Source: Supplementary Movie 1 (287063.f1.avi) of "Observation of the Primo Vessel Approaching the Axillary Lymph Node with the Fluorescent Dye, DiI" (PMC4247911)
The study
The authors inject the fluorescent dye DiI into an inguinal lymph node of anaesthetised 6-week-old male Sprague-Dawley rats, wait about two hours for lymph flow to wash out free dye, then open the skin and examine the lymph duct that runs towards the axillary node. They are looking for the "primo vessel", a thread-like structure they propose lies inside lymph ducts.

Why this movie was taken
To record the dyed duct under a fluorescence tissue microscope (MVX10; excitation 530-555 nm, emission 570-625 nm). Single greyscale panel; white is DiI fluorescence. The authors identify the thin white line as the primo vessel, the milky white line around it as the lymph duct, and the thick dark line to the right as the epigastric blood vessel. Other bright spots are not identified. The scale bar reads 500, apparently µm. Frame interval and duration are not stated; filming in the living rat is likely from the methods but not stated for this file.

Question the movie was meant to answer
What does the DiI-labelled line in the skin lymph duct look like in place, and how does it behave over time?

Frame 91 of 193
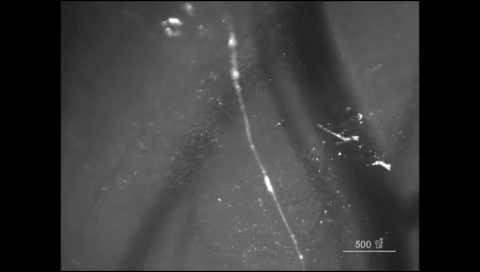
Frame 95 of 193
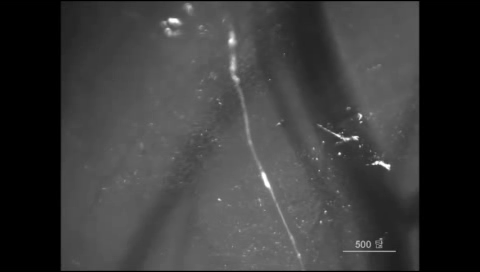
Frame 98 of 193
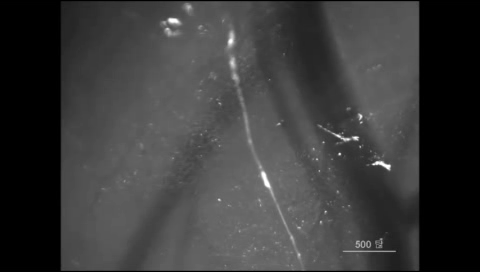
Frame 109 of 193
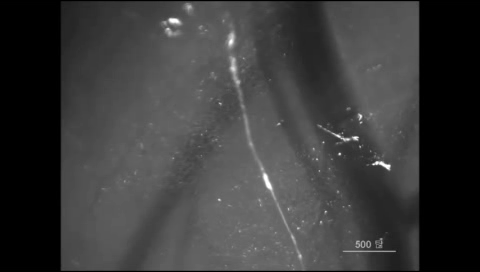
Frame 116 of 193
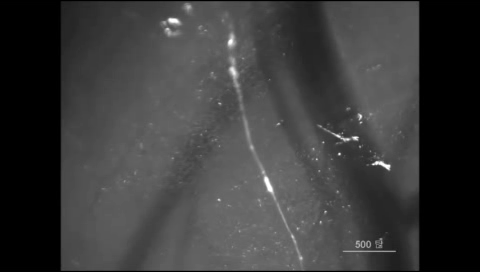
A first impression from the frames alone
Stretch and compression swap ends between the slide and the final state. In the slide, label crowds between the two swellings while the stretch beyond the spindle lengthens by a few percent. At the end the pattern is reversed: the strand is lengthened between the lower swelling and the mid-strand bead, and the spindle-to-terminal stretch is slightly shorter and appears more bowed. A flexible thread held near both ends and dragged along its length should be stretched behind the drag and compressed ahead of it, so a reversal of drag would give this swap. Shortening then lengthening of a duct segment near the first swelling could produce the same pattern. The swap itself is read from frames; either cause is inference.

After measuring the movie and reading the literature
Dyed lymph thread crowds, stretches, then settles longer
In one event in one rat, a dye-labelled thread along a skin lymph duct bunched near one end and stretched elsewhere, then settled slightly longer near that end; the strain pattern changed but did not simply swap ends.

What cannot be tested comes first: this is one event in one movie, with no flow tracer, no resolved duct wall and no stated frame interval. Cause and mechanism are therefore inference.

The strand lies still for about 70 frames, makes one abrupt slide towards the top of the image, then returns past its start. I traced its centreline in all 193 frames and measured arc lengths between beads. The movie is vertically squashed relative to Figure 1(b), so I repeated the lengths with that corrected; no sign changed.

The slide is real. In 8 of 8 peak frames (5 distinct images) the two upper swellings lie closer (-21%, or -23% corrected) and the three main intervals below are stretched (about +4 to +6%). Nearby tissue is still: 34 of 35 textured patches moved 1 px or less, while the same matcher found the known motion of 4 of 4 beads.

The end state is partly as described. In 23 of 23 late frames (13 distinct images) the strand is longer between the lower swelling and mid bead (+5.7%), and the far end is more bowed. But that upper interval was also stretched in the slide, so it did not swap. The distal interval is shorter in 23 of 23 frames by the main measure, yet only by about 1%. Five of six spindle landmarks agree and one does not, and the terminal bead is by then faint, double-peaked and near the edge. I call this weak support, not a compression. The interval that clearly reverses is the one between the swellings. The strand just below the lower swelling lengthened most (+21%).

These facts favour local shortening then lengthening near the swellings, perhaps a lymphatic contraction (about 50%). Several measurements count against it. The mid bead moved first and the stretch above it was briefly compressed and bowed. Slide strain is only roughly uniform, so a simple end pull is not shown. Strand width and duct profile did not clearly change, and the flanks did not shorten with the strand. Reversing drag keeps about 25%: the late strain does fall along the strand as it predicts.

The source paper says only that the movie shows movement. The nearest work, PMC7125298, argues that rat lymphatics change axial stretch during pumping and mentions axial motion in situ without data. What remains new is a per-interval strain record of one event. It is a modest case of a familiar kind, and says nothing on whether the strand is a primo vessel.

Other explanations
1) Lymph drag reversing on a tethered thread free in the duct (first reader): about 25%. For: the strand moves past still flanks; the late strain declines downward (+4.3, +5.6, +0.7, -1.15%) and displacement peaks mid-strand, as distributed downward drag would give; in the slide, drag mainly on S2 as a plug would also work. Against: S2-mid keeps its sign in both phases (8/8, 23/23); distal compression is weak. Flow unmeasured.
2) Tilt, focus, out-of-plane motion: about 10%. For: swelling shapes change and the lower strand shifts sideways from frame 72; could supply 1-2% late changes. Against: cannot readily give -21% beside +5% with still flanks.
3) External tug, breathing, handling or drying: about 10%. For: exposed surgical field, single event. Against: still flanks and debris, no rhythm.
4) Landmark or codec artefact: about 5% for the slide; about even odds for the sub-1% distal shortening.

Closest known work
Nearest: PMC7125298 (opened). Rat tail collecting lymphatics: in situ axial stretch about 1.24; axial stretch argued to change as valves open and lymphangions contract; axial motion of lymphangions in situ stated as data not shown. Same: axial strain and motion in rat lymphatics. Left as new: per-interval strain of a labelled strand through one event, without proof of contraction.
PMC4247911 (opened): same movie, movement mentioned only.
PMC3673341 (passages opened): same duct, thread called elastic from coiling after removal; static.
PMC4791497 (passages opened): thread called mobile and floating in vivo; no strain in the passages read.
PMC3703348 (abstract only): rabbit primo vessels said to adhere to the lymph vessel rather than float.
PMC9982568 (abstract only): rat lymphatic pump as contracting segments.

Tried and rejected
Row-236 feature as a material landmark: does not travel with the spindle. First spindle-top tracker lost its target; replaced. Spindle edges at levels 140/160 merge with the strand (not used). Strand width and lateral duct profile as contraction readout: no clear change. Bending alone: arc and chord changes agree below S2. Aspect distortion as the cause: signs and sizes survive correction. Flank matching of all patches included textureless ones with spurious jumps up to 12 px; repeated with texture and match thresholds plus a positive control. Automatic calibration of the scale bar and bright debris failed, so micrometre values are not given. Searches for primo-vessel elasticity and for filaments moved by lymph flow found nothing matching.

